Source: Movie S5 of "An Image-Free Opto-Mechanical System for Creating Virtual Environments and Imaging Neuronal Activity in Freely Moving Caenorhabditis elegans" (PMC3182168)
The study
The authors build a motorised stage system that keeps a fluorescent target centred under a high-power objective, and use it to stimulate or record identified neurons in freely crawling worms.

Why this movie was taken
It records two ventral motor neurons, VA4 (A-type) and VB5 (B-type), together with behaviour. A young adult crawls between coverslip and agarose. The unc-17 promoter drives the ratiometric calcium sensor TN-XXL in motor neurons; dsRed (unc-122 promoter) in nearby non-neuronal cells serves as the tracking target. Upper left: 4× spotting camera; red dots and lines define bending angle θ. Upper right: path of the target, black dot = current position, bar 100 µm. Lower left: 63× calcium camera; individual cells and wavelength band are not labelled. Lower right: emission ratios (bar 20% ΔR/R) and θ in radians (positive dorsal, negative ventral), with a time cursor. Blue = forward, red = reverse. Full traces are drawn throughout; time axis about 0 to 43 s.

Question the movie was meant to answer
How does calcium in these two motor neurons relate to body bending and direction of locomotion?

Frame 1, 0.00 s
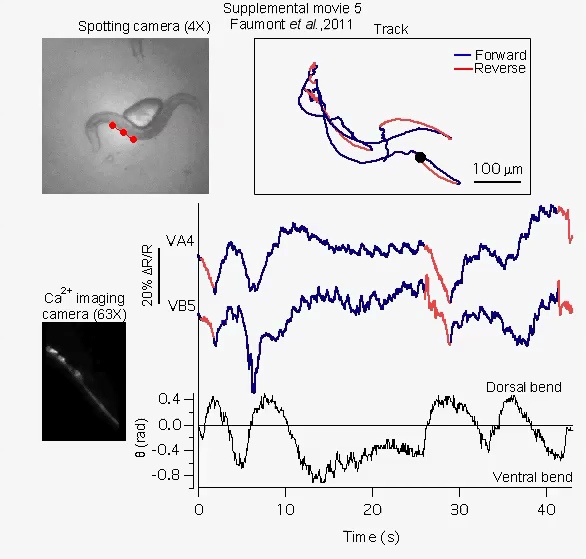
VA4 and VB5 are cholinergic motor neurons of the ventral nerve cord, and both excite ventral body-wall muscle. Earlier ablation and genetic work assigned A-type neurons mainly to backward crawling and B-type to forward crawling. Acetylcholine from these cells shortens ventral muscle and also recruits GABAergic neurons that relax the opposing dorsal muscle, so alternating activity on the two sides bends the body. TN-XXL, a FRET sensor built on troponin C, reports their calcium; taking a ratio cancels much of the intensity change caused by motion. The experiment asks whether each neuron's calcium follows local bending, crawling direction, or both.

At the start, the worm holds a sinusoidal posture, but the measured segment sits between opposite bends and is nearly straight, with θ close to zero. Sensor-expressing cell bodies lie in a row along a fluorescent process, consistent with the ventral cord, though I cannot tell which are VA4 and VB5. The animal is at the onset of a short reversal. Both ratios begin at intermediate levels, and the pre-drawn traces show them falling together over the next two seconds as the segment bends dorsally. For VA4, that is not what a simple "reverse means active" rule predicts, so bending may matter as well.

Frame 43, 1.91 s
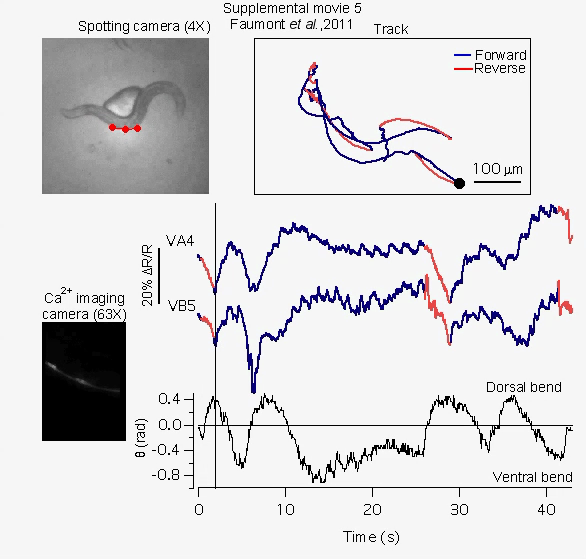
The worm has completed a short reversal, carrying the tracked segment back roughly 100 µm, mostly in the last second. A dorsal bend has formed there: after a slight ventral dip, θ climbs to about +0.4 rad, and the ventral cord now curves along the outside of the bend, where ventral muscle must be lengthened. Calcium falls by somewhat over 10% ΔR/R in both neurons, steadily in VA4 and mostly late in VB5. Probably both are giving ventral muscle less excitation while dorsal motor neurons, which are not measured here, drive the opposite side.

VB5's decline fits its forward-crawling role, but VA4's does not fit a simple reverse-on switch. Command input for reversal may set which class can be active while local bending signals shape each cycle. Because direction and bend changed together, this episode cannot separate them, and TN-XXL's slow kinetics blur exact timing. The cord's dimming is not itself evidence of lower calcium, since focus can change brightness.

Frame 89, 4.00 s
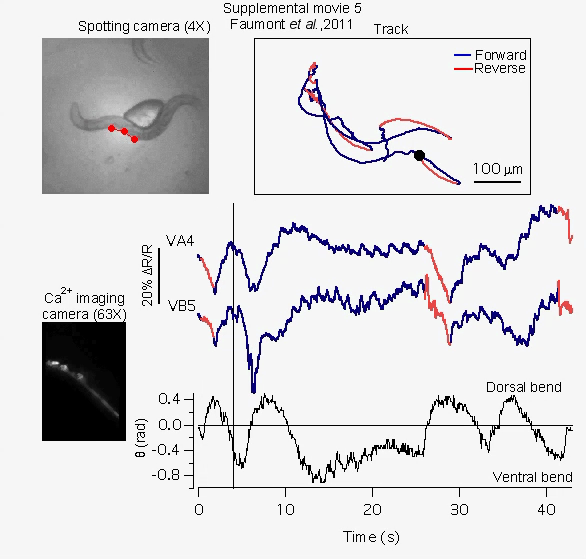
The worm has resumed forward crawling, and the tracked segment is swinging from a dorsal into a ventral bend as it travels about 100 µm. θ falls from about +0.4 to −0.4 rad, placing the ventral cord on the inside of the curve, where ventral muscle should be shortening. Calcium rises in both neurons, by roughly 16% ΔR/R in VA4 and 12% in VB5. The rise starts near the dorsal extreme and peaks around 3.5 s, after which VB5 slips back by about 3%, before the ventral bend is complete. That is as expected if excitation leads contraction.

VB5 behaves as a forward-class neuron should, but VA4 does too, which strengthens the case that bend phase modulates its calcium. Shared rhythmic input, stretch feedback or electrical coupling could align the two cells; the recording cannot distinguish these. Somatic calcium in VA4 also need not mean that it drives muscle as strongly as VB5. Direction changed along with bend again, and the cord nearly doubled in brightness over the same two seconds, so part of the joint rise could be optical. A dorsal swing during uninterrupted forward crawling would be a cleaner test.

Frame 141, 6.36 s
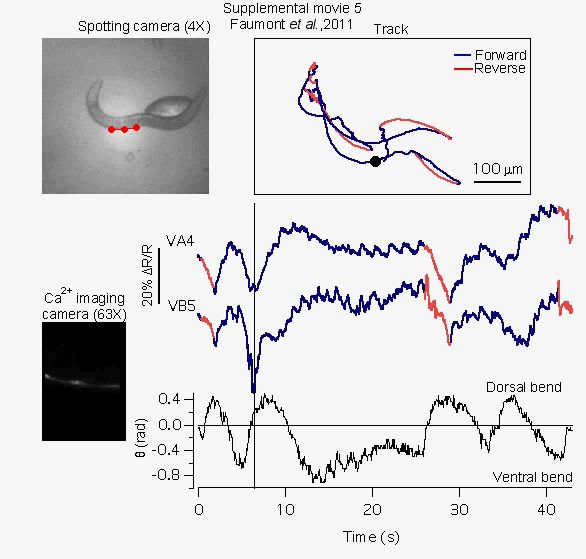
The worm keeps crawling forward, about 90 µm more, while the tracked segment completes its ventral bend and swings dorsally. This is a cleaner test of direction: it stays constant, yet calcium falls in both neurons. θ reaches roughly −0.65 rad near 5 s, crosses zero around 6 s and is about +0.2 to +0.3 rad now, with the cord moving to the outside of the curve. VA4 begins to decline before the ventral extreme and loses about 15% ΔR/R. VB5 holds up until close to that extreme, then drops steeply by about 30%.

Both neurons are probably withdrawing excitation from ventral muscle as the dorsal phase takes over. Reversal is therefore not needed for either decline, and bend phase probably governs VA4's calcium during forward crawling too. VB5's larger swing would suit stronger forward-circuit drive, but the cord's fluorescence falls to about half as the segment bends dorsally, and background can distort a ratio taken from dim cells. I would not lean on VB5's depth, and some of the joint fall may be optical. One cycle also cannot separate rhythmic input from stretch feedback.

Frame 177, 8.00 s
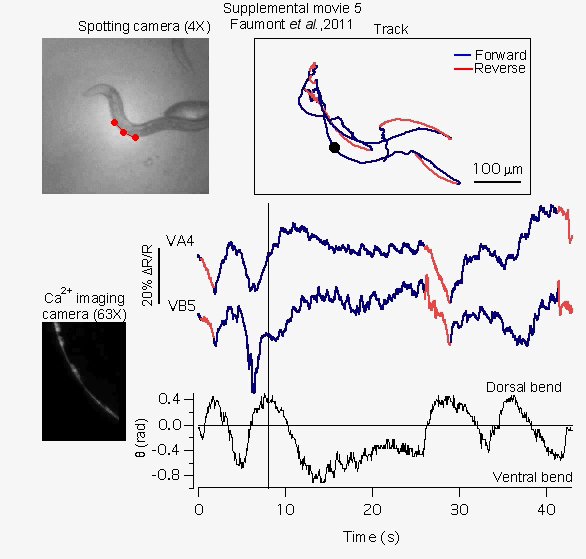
The worm continues forward about 90 µm, and both neurons regain calcium while the tracked segment is still in its dorsal bend. θ goes from about +0.2 to +0.4 rad and levels off, keeping the ventral cord on the outside of the curve, where ventral muscle is long. Direction has not changed, so the rise, like the earlier fall, needs no switch in direction.

VA4 climbs steadily by about 12% ΔR/R, starting around 6.6 s, a second before the dorsal extreme. Its calcium therefore does not simply mirror bend angle. Probably excitation is building ahead of the next ventral contraction, through rhythmic drive or feedback from stretch here or in neighbouring segments.

VB5 turns up at nearly the same time and rebounds by about 20% within a second, then stalls near its level in the first dorsal bend. The cord regains its brightness over the interval, adding to my doubt about the trough's depth and so about the size of this rebound. From about 7.2 s the two cells clearly differ: VA4 keeps climbing while VB5 stays low through the dorsal phase, so they are not locked together.

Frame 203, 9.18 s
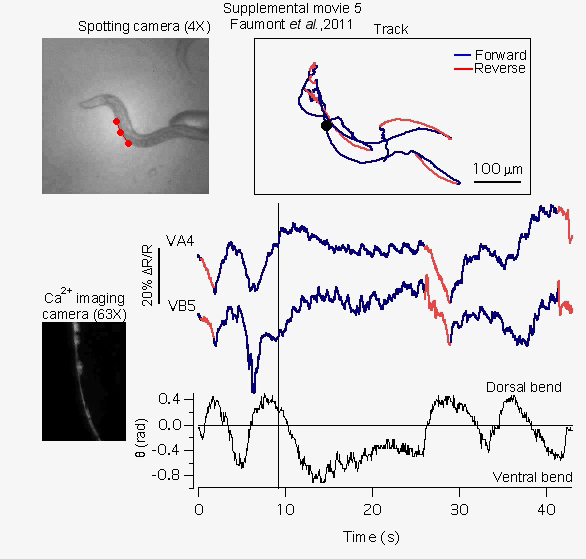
The worm is leaving its dorsal bend, and the two motor neurons now part ways: VA4 keeps gaining calcium while VB5 stays flat. Still crawling forward, the animal advances about 50 µm, and θ eases from about +0.4 to +0.25 rad as the ventral cord straightens. VA4 rises another 5 to 6% ΔR/R, regaining the level it reached around the first ventral swing although the segment is still bent dorsally. VB5 holds or dips slightly.

This is awkward for a strict class rule, since the supposed backward neuron is the one rising during forward travel. It also weakens the idea that one shared input sets both cells. The bend can begin to unwind without a rise in VB5's somatic calcium, probably because dorsal muscle is relaxing, neighbouring motor neurons are acting, or the wave is arriving from farther forward. VB5's release sites could also be active without a clear somatic signal. In the first cycle both cells rose close to the dorsal extreme, so VB5's lag varies between cycles.

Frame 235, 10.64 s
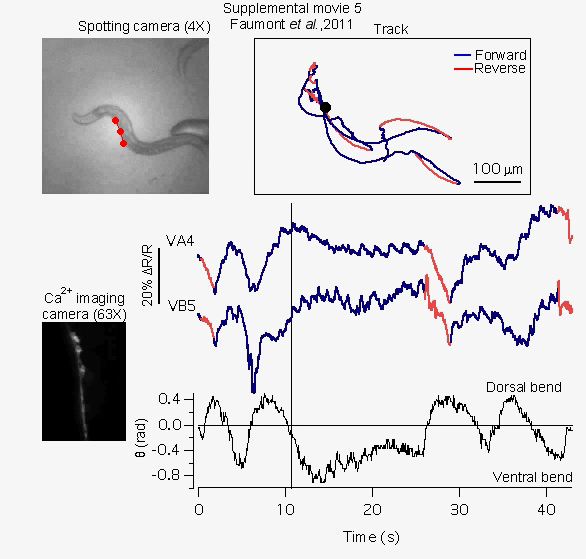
VB5 now joins VA4, so both ventral motor neurons are high in calcium as the segment passes from dorsal to ventral bending. The worm still crawls forward, but advances only about 40 µm, slower than before. θ falls from about +0.25 to −0.15 rad, crossing zero near 10.3 s, and the ventral cord straightens. VB5 climbs about 6 to 7% ΔR/R, starting roughly a second before that crossing, as expected if its excitation helps shorten ventral muscle.

VA4 jumps about 5% soon after 9.2 s, then stays nearly level while the bend changes sign. That puts it above its first ventral-swing peak. Leaving aside VB5's doubtful rebound near 6.5 s, VA4's climb began over two seconds before VB5's. The two neurons therefore share a broad ventral-going phase but not a common time course, probably reflecting different inputs or earlier local history on top of shared rhythm. VA4's jump is abrupt for TN-XXL, so a small focus shift may contribute. High calcium in VA4 evidently does not prevent forward travel, though its synaptic output is unmeasured.

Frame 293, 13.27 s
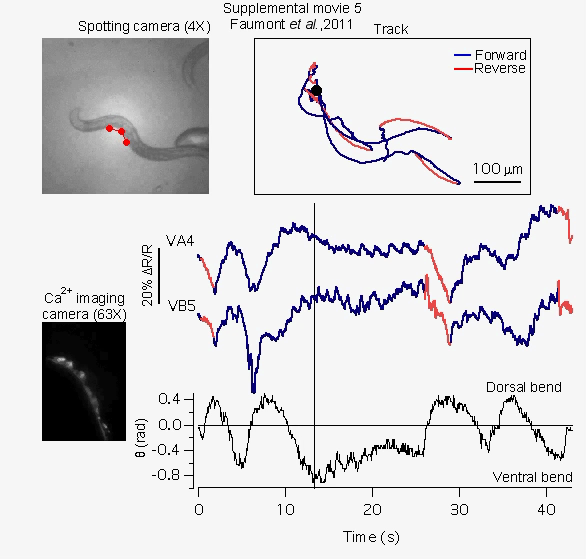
The ventral motor circuit drives the tracked segment into its deepest bend so far, with VB5 calcium high while VA4 has begun to decline. θ falls from about −0.15 to −0.85 rad, beyond the first ventral extreme of roughly −0.65, and the cord curves along the inside of the bend. VB5 gains about 8% ΔR/R, nearly all by 12 s, then plateaus as the bend deepens, consistent with sustained excitation of shortened ventral muscle. VA4 peaks near 11 s and then loses about 5%, again turning down before the ventral extreme and before VB5, as in the first cycle.

The worm advances about 40 µm, mostly in the first half, then nearly stops. Local bending therefore continues with little travel, and VB5 calcium does not track forward speed. In other work, B-type neurons are activated by bending of the segment ahead in the same direction. Such feedback could help sustain VB5 here, but steady descending drive would also fit.

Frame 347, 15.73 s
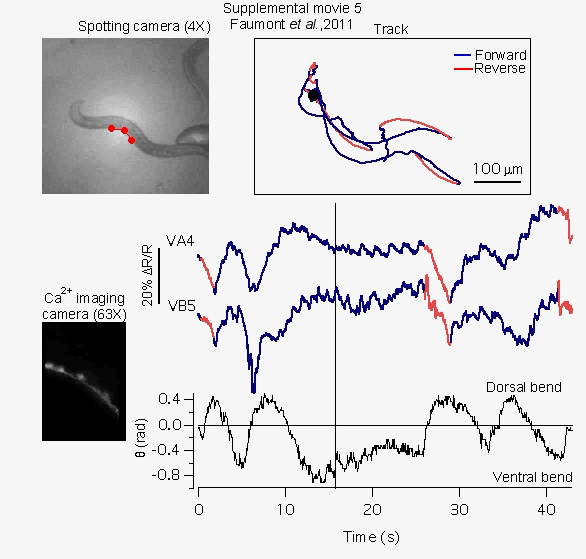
The worm nearly stalls, and its ventral motor circuit settles into a held ventral bend instead of swinging dorsally. The animal creeps only 10 to 15 µm while θ bottoms near −0.9 rad and eases to roughly −0.7. The local ventral cord straightens somewhat, so ventral muscle is probably lengthening slightly.

VB5 stays high, fluctuating by a few percent without a clear trend, as expected if sustained excitation helps hold the bend. Descending drive, feedback from the bent body or slow calcium clearance could maintain it; passive confinement in the agarose may also preserve the posture.

VA4 drifts down another 4% or so, but remains about 16% above its earlier trough. In the first cycle a similar early decline preceded a prompt dorsal swing; here it does not, so falling VA4 calcium is not sufficient to end a ventral bend. It may instead reflect adaptation or weakening input. Because the trace is still scored as forward, "forward" here does not guarantee active propulsion.

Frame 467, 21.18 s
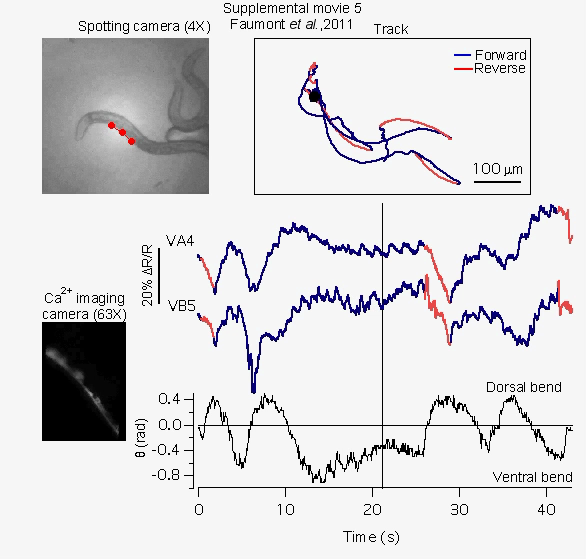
The worm stays essentially stalled, ending within about 10 µm of where it began, and its tracked segment gradually relaxes without leaving the ventral bend. It does slip backward by roughly 20 µm between about 17.5 and 18.8 s, still scored as forward, and then recovers the distance. θ eases from about −0.7 to −0.35 rad, mostly by 20 s, and the ventral cord straightens.

The head, meanwhile, swings from a dorsal to a ventral curve after 18 s, so the front of the animal keeps moving while the segment behind it does not alternate. Probably the wave is failing to propagate backward. In kinker mutants, head swings that do not travel down a stalled body have been attributed to competition between forward- and reverse-driving motor neurons (PMC5780044); raised calcium in both VA4 and VB5 would suit something similar here. A second worm also noses in beside the posterior body from about 17 s, well after the stall began, so touch or obstruction could prolong it.

VB5 loses roughly 6% ΔR/R by 18 s, during the backward slip, regains about as much by 20 s as the head swings ventrally, then gives back some 4%. The rebound would suit B-type stretch feedback, but it does not last although the head stays ventral. VA4 stays level within a few percent while the bend halves, so its calcium is not a readout of angle.

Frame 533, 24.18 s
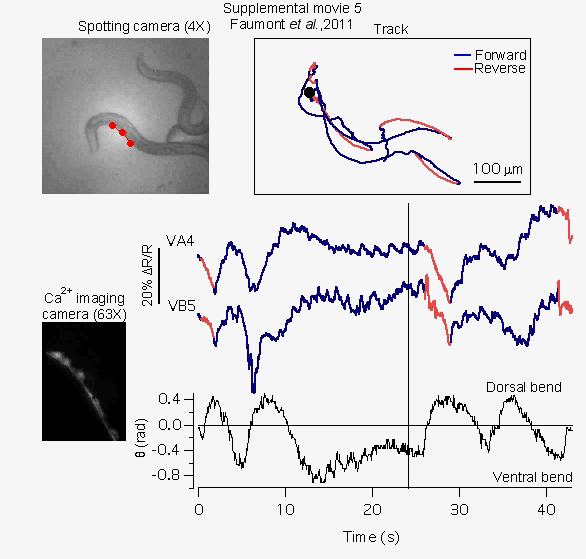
VB5 is now gaining excitation while its own segment hardly moves. Its calcium climbs about 6 to 7% ΔR/R, slightly above its level during the deepest ventral bend, although θ only drifts from about −0.35 to −0.42 rad. VB5 calcium is therefore not a simple readout of local angle either.

The stronger change is farther forward: the head and neck tighten their ventral curve until about 23.7 s, then the tip opens a little. VB5's earlier rebound faded by 21 s, but this is a second, more sustained rise alongside ventral bending ahead, which makes B-type stretch feedback more plausible. Rising descending forward drive could produce the same correlation. The cord's brightness changes by only about a tenth, so an optical effect should be small.

The worm creeps only about 15 µm, so this extra VB5 activity has not produced effective propulsion. Ventral muscle may be too weakly driven, or opposed by dorsal tone. VA4 fluctuates by a few percent with no lasting trend; whatever lifts VB5 does not act equally on its A-type neighbour.

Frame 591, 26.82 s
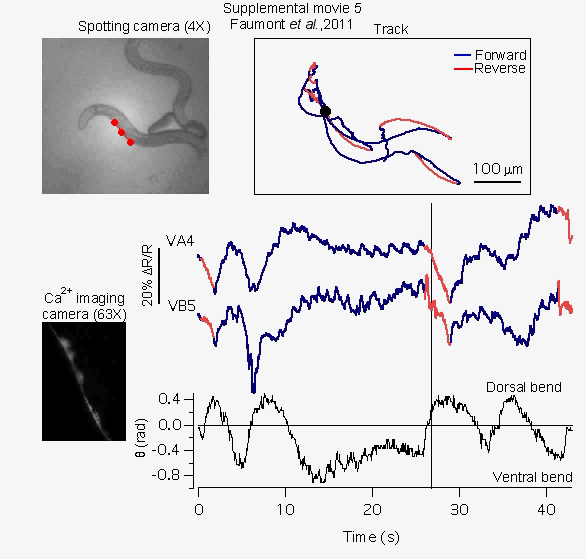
The worm breaks its long stall by reversing, and the held ventral bend collapses within a second. Until about 26 s it only creeps forward, with θ near −0.45 rad, while the head curls more tightly ventrally and then uncurls. It then backs up roughly 60 µm, and θ crosses zero to about +0.2 rad. Just behind the segment the body already curves dorsally, so backing up along its own path, with a head-directed wave, probably brings that bend into the segment.

VA4 does not rise as reversal begins; it loses about 3 to 4% ΔR/R. Its steady level before the switch makes this a clearer challenge to a reverse-on rule than the opening episode, although bend and direction still change together. VB5 spikes briefly by several percent near 26.2 s, then falls about 12% from that peak, ending some 8% below its level before the switch. The fall fits withdrawal of both forward drive and ventral excitation. The spike is very abrupt for TN-XXL and coincides with the sudden lurch backward, when the cell bodies shift and then blur, so motion may have disturbed the ratio.

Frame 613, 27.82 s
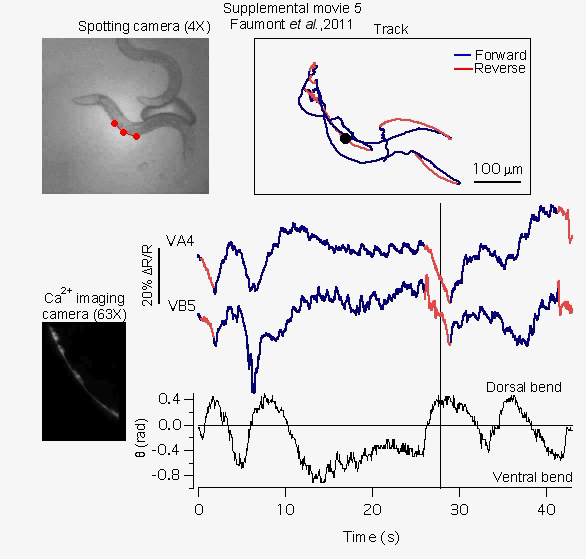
The worm sustains its reversal, backing up about 70 µm in one second, and both ventral motor neurons keep losing calcium as the dorsal bend is established. θ rises from about +0.2 to +0.35 or +0.4 rad, mostly in the first half of the interval, then levels off. The ventral cord bows along the outside of the curve, where ventral muscle is stretched, and the head's ventral curl straightens out.

VA4 loses roughly 9% ΔR/R and VB5 about 4%, so during rapid backing the A-type cell falls faster. VA4 keeps dropping after the angle has settled, probably through continuing withdrawal of excitation, slow calcium clearance or TN-XXL lag. This argues against reversal alone raising VA4 calcium, but not against a backward role: the segment is in its dorsal phase, when a ventral motor neuron should be quiet. A fair test needs a ventral swing during reversal. VB5's fall fits either dorsal phase or loss of forward drive.

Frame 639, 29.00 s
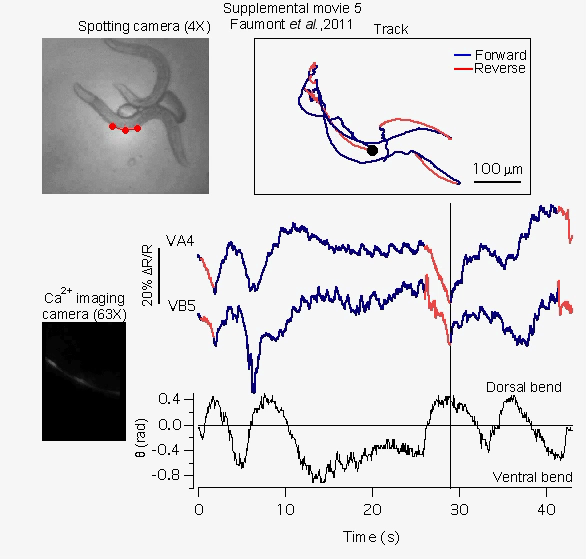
The worm completes its reversal with the tracked segment held in a dorsal bend, and both ventral motor neurons keep losing calcium. It backs up about 60 µm while θ stays near +0.4 rad. The ventral curve in the neck straightens, as expected if the bending wave travels headward.

VA4 falls another 8% ΔR/R to its lowest level in the recording. VB5 falls about 11%, most steeply near the end, roughly to its trough in the first reversal. With the angle nearly constant, bend alone does not explain these declines. In the forward dorsal bend near 8 s VA4 was rising, so direction may alter its timing or tone relative to bend. Loss of forward drive could explain VB5's fall, but VA4's still runs against simple reverse-on activity. Inhibition, slow calcium clearance and sensor lag remain possible. The cord also loses half its brightness in this second, becoming dimmer than at any other time, so the last steep drop in both cells may be partly optical; VA4's decline, at least, was under way before the dimming.

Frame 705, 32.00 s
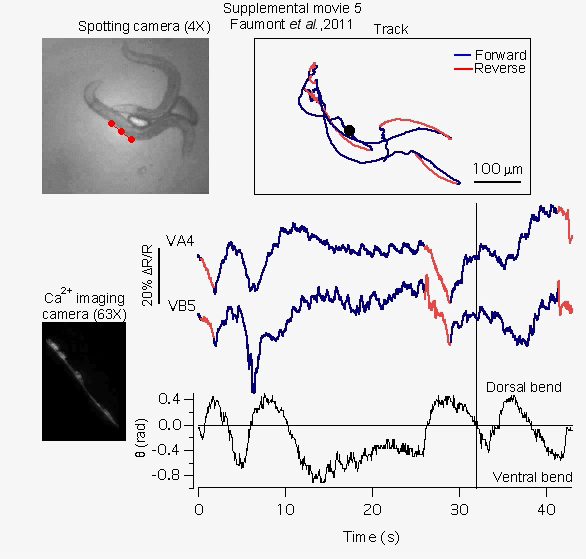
The worm resumes forward crawling, and both ventral motor neurons regain calcium before the dorsal bend has unwound. As the first reversal did near 2 s, the end of this one coincides with a joint upturn. The segment advances about 65 µm, fastest between 30 and 31 s. θ eases only to about +0.3 rad in the first second, then falls to near zero as the ventral cord straightens.

VA4 gains about 16% ΔR/R, including a sharp step near 30.4 s, then plateaus. VB5 gains about 10%, most of it by 30.5 s, and levels off below its pre-reversal level. VB5 does not lag as in the previous forward cycle, so a shared input, perhaps released by the direction switch, may recruit both cells ahead of ventral contraction. VA4's rise on leaving reversal again contradicts a reverse-on rule. However, the cord more than doubles in brightness as both ratios climb, so a shared optical effect could exaggerate their simultaneous rise.

The head now curls dorsally while the segment's own dorsal bend unwinds, as expected if a new half-wave is starting in front.

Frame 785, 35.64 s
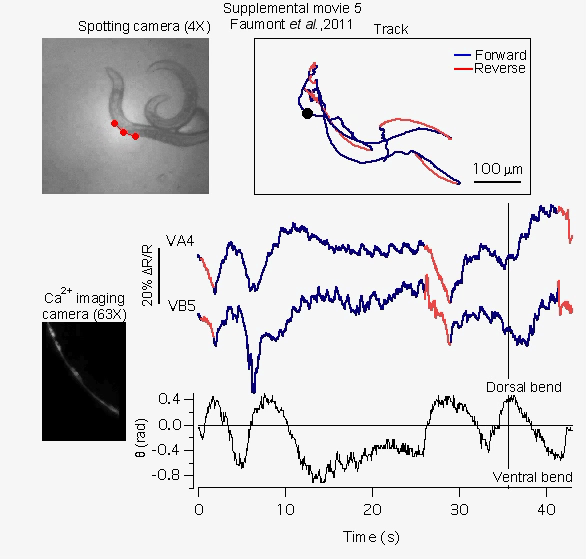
The forward-crawling worm runs through a brief, shallow ventral bend, and both motor neurons lose calcium as the next dorsal bend arrives. θ falls from near zero to about −0.4 rad near 33.3 s, recrosses zero around 34.5 s and reaches about +0.4. The head's dorsal curl opens as that curvature enters the segment behind it, as expected for a tailward forward wave. The worm advances about 100 µm, mostly after 34 s.

VA4 and VB5 each gain about 3 to 4% before the ventral extreme, peaking near 32.5 s. VA4 holds until about the extreme, loses about 7%, then turns up by about 3% near 35.2 s, before the dorsal bend is complete. VB5 loses about 8%, mostly after 34 s, and has not recovered. VA4 thus again turns up early and alone, as in the dorsal bend near 8 s, which may mean that its phase lead recurs during forward travel. The cord brightens sharply at that same moment, so the small upturn could be optical, although VB5 shows no matching rise. If real, it fits differently timed rhythmic or stretch input to the two neurons.

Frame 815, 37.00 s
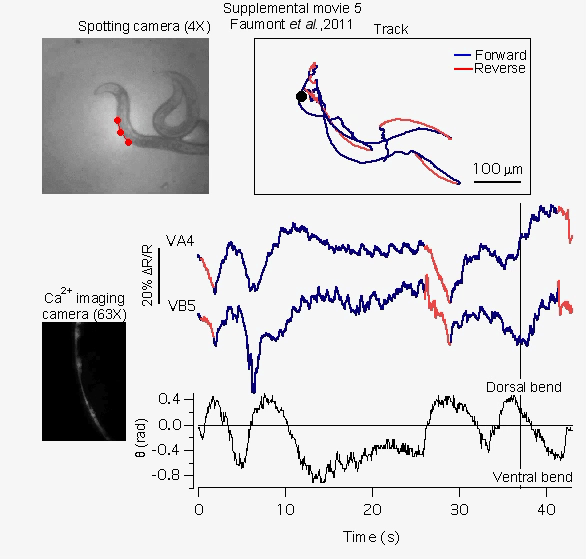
The forward wave is bringing the next ventral half-cycle toward the tracked segment, and the two motor neurons separate again: VA4 starts gaining calcium while VB5 sinks to a low plateau. The worm advances about 40 µm. θ peaks slightly above +0.4 rad near 36.3 s and eases to about +0.25, while the head curls ventrally ahead of the segment.

VA4 hardly changes for the first second, then climbs steeply by at least 5% ΔR/R just before 37 s, with the segment still bent dorsally. VB5 loses another 4% or so and levels off. This is still the dorsal phase in which VA4 first turned up near 35.2 s, the second during forward travel in which VA4 rises while VB5 stays low. The cord's brightness is nearly steady through this larger step, so it is better evidence of a VA4 lead than the earlier upturn, and favours differently timed inputs. VB5's low calcium fits a stretched ventral side, and ventral bending at the head has not yet raised it; B-type stretch feedback would probably require the bend to reach a nearer segment. VA4's step is abrupt for TN-XXL, so motion may exaggerate its size.

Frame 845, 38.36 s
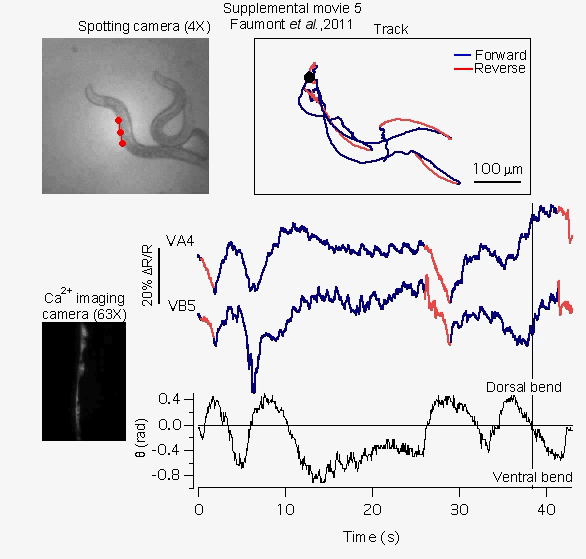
VB5 now joins VA4 in the rise toward the next ventral half-cycle, again as the later partner. The worm advances steadily by about 45 µm, and θ falls from about +0.25 rad to zero as the ventral cord straightens. VB5 stays near its trough until about 37.9 s, then gains roughly 4 to 6% ΔR/R, so excitation of ventral muscle probably builds just before the bend changes sign. VA4 pauses after its step near 37 s, then gains about 7%, mostly in the second half, passing its level near 11 s although the worm is moving forward.

VB5's upturn comes as the ventral curvature has moved from the head into the neck, nearer the segment, while the head tip opens and begins to turn dorsally. That is what B-type stretch feedback from anterior bending would predict, but a rhythmic descending drive travelling with the wave fits equally. VA4's first step led VB5 by about a second, which suggests another trigger, but its second climb starts together with VB5's. The two cells may therefore combine a private input with a shared one.

